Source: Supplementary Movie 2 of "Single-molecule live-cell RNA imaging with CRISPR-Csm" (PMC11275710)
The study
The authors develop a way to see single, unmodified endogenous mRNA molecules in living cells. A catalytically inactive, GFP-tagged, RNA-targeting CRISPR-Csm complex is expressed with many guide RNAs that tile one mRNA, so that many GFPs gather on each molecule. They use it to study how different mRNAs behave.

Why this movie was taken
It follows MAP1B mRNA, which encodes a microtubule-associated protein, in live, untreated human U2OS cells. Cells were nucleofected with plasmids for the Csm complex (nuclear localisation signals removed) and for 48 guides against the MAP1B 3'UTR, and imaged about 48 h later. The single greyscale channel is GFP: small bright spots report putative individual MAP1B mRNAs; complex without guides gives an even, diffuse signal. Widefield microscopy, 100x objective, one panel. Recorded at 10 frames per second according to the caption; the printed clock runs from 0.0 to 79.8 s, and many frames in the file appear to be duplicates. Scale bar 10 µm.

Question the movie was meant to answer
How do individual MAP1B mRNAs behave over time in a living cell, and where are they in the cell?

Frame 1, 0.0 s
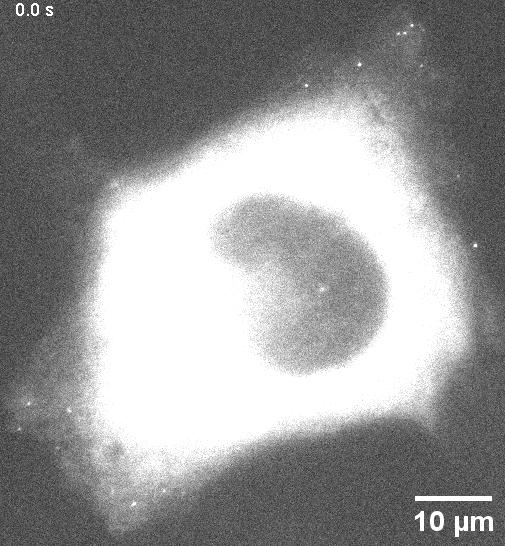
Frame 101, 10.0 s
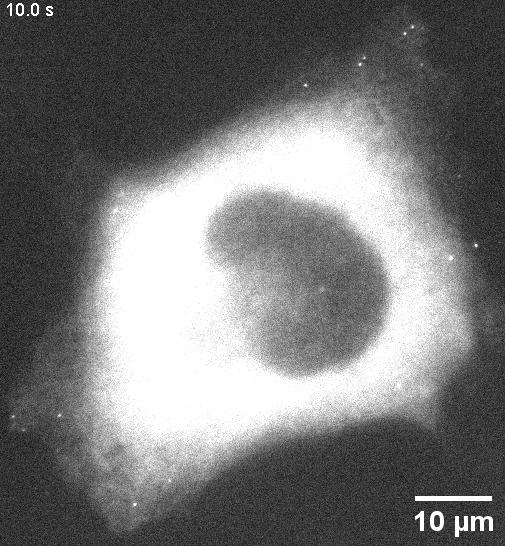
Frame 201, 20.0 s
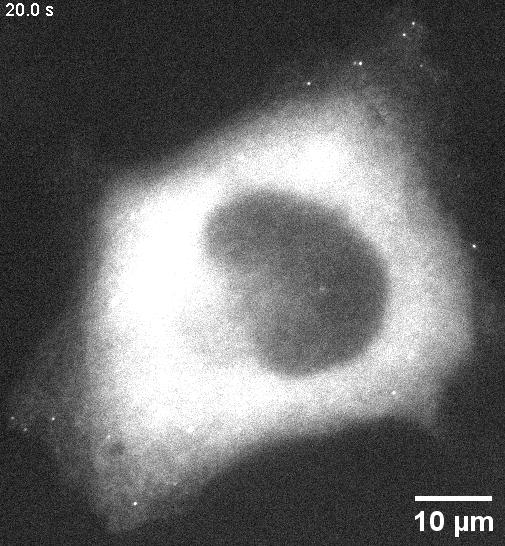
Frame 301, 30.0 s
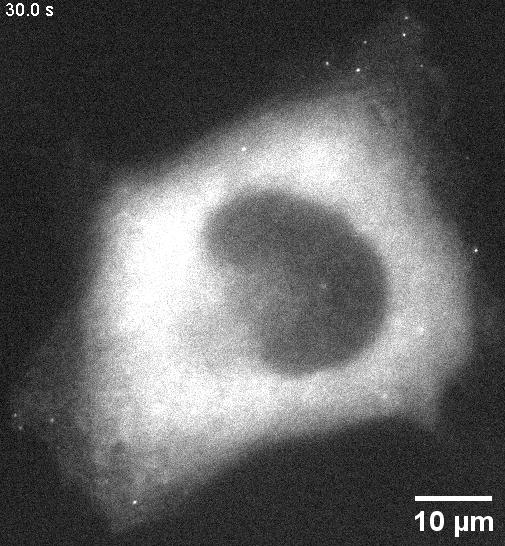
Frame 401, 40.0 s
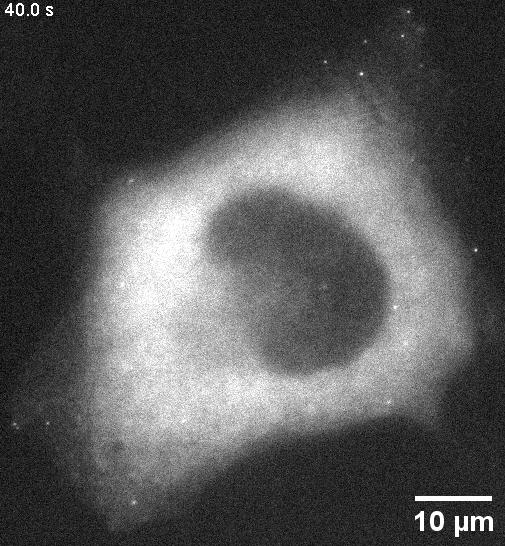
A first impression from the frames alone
One endogenous MAP1B mRNA shuttles both ways along one line, then stalls for the rest of the movie. Seen: the innermost far-tip spot leaves at about 3.6 s and makes several inward and outward legs of 2-8 µm at roughly 1.6 µm/s, with a hold of about 3.5 s. It stops at about 22 s, several micrometres short of where it started, and barely moves afterwards. Established: free mRNP diffusion does not hold a line at this speed, whereas dynein and kinesin cargoes do. Inference: a single mRNP carries or recruits opposing motors and can be captured wherever it stops, not only at the tip. It overlaps a stationary transcript when passing it, so identity across each crossing is inferred.

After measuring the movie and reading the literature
One MAP1B mRNA shuttles in and out
One labelled MAP1B mRNA in a cell protrusion ran back towards the cell body with two reversals and a pause, then ran outward on a diverging path and stayed near the side edge; the source paper already reports this same molecule going backward and then forward, and what drives it was not tested.

The mechanism is untested: the movie has no microtubule, organelle or motor label and no inhibitor. What it does show is one molecule's path. 

A labelled MAP1B spot rests near the tip of the upper protrusion until about 3.4 s, runs inward 5.2 µm, reverses outward 2.5 µm, runs inward 5.3 µm, holds for 3.4 s, runs inward 4.2 µm, then turns and runs outward 8.4 µm, stopping at about 22 s. Speeds are 1.6-2.1 µm/s. It then stays within 0.3 µm in all 279 fitted frames of 288. 

It is one particle. It merges with a brighter neighbour only at 10.4-10.8 s, and both brightness order and speed are kept. Drift is at most 0.2 px by 22 s. One measurement is unexplained: the spot later dims by about 30% while the neighbour does not. 

Two parts of the first report fail. The path is not one line, because the return diverges by about 2.2 µm. And stopping 'anywhere' is not shown: the long stop is the position nearest the side edge (0.6-1.7 µm). The start and the mid-path hold lie about equally far from that edge, so the start cannot be called an edge anchor either. 

Microtubule motors are the best explanation, by inference from speed and straightness. Opposing motors on the mRNP itself are less certain, since riding an organelle would look the same. Two of five long-running MAP1B spots in three cells reversed, including one in a puromycin-treated cell. That second spot is not detected from about 42 to 46 s, after its reversal. The count is rough, because the linking missed two of the four movers that the paper boxes in the main movie. No NOTCH2 track of 247 had a comparable run, a weak negative in a dense, short movie. 

The paper already reports this case. Its text says that mRNAs occasionally move backward and then progress to the edge, naming ROI 2 of this movie. Fig. 3g plots only the last outward leg, but Fig. 4e appears to be the same protrusion, with both paths drawn and the final stop marked stationary. The complex-alone control shows no such spots, in one still image. Bidirectional mRNA transport is known in dendrites and proposed for KIF1C cargo. 

What is left is a timed trajectory of one molecule. It would matter more if many MAP1B spots, scored for direction with microtubules and organelles labelled, showed regular retrieval from the periphery.

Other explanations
1) Identity swap: below 3%. Against: brightness order and speed are kept through the one merge and the kymograph is continuous. The later dimming of the mover is unexplained but comes after the merge. 
2) Free or confined diffusion: below 1%. Against: straight constant-speed legs. No simulated null was run. 
3) Drift or membrane flexing: below 3%. Against: drift 0.2 px or less during the shuttling, neighbours do not follow. 
4) Hitchhiking on an organelle: about 35%, a subset of the best explanation; untestable here. 
5) One motor type on antiparallel microtubules: about 10%; path divergence allows it, overlap near the cell body does not demand it. 
6) A multi-mRNA granule or a Csm aggregate: about 15%. It is dimmer than its neighbour (about 100 against 160), which suits a single mRNA, but smFISH validation was in fixed cells, spots are 'putative' in live ones, and the complex-alone control is one still image.

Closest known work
Nearest: PMC11275710 (opened): same spot, same backward-then-forward statement, same motor model. Left as new: only the timed full trajectory. 
PMC12700784 (opened passages): published version, same sentence. 
PMC6639396 (opened passages): Rgs4 MS2 granules move bidirectionally in dendrites, reverse at branch points and are not irreversibly anchored; tagged RNA, neurons. 
PMC8594469 (opened passages): Net1-3'UTR reporter mRNA moves with KIF1C to protrusions at 2.6 µm/s; back-and-forth motion is proposed in its discussion; different transcript. 
PMC12002053 (opened passages): CNBP-KIF1C adaptor, linear mRNA runs; different transcript. 
PMC10948360 (search result only): oskar mRNA with dynein and kinesin-1. PMC9804286, PMC10946522 (search results only): beta-actin and Arc mRNP motion in neurons.

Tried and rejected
Rejected: identity swap, drift, repeated frames. Release from an edge anchor was weakened by the edge distances. Automatic linking fragments tracks and recovers only 2 movers in the main movie (boxes 1 and 2), whereas the paper boxes 4, so 2 of 5 is a rough count and no inward-to-outward ratio is claimed. Its shorter runs in all movies, NOTCH2 included, may be linking errors. The neighbour's slow movement after 22 s (about 1.6 by 2.5 µm) was not pursued.

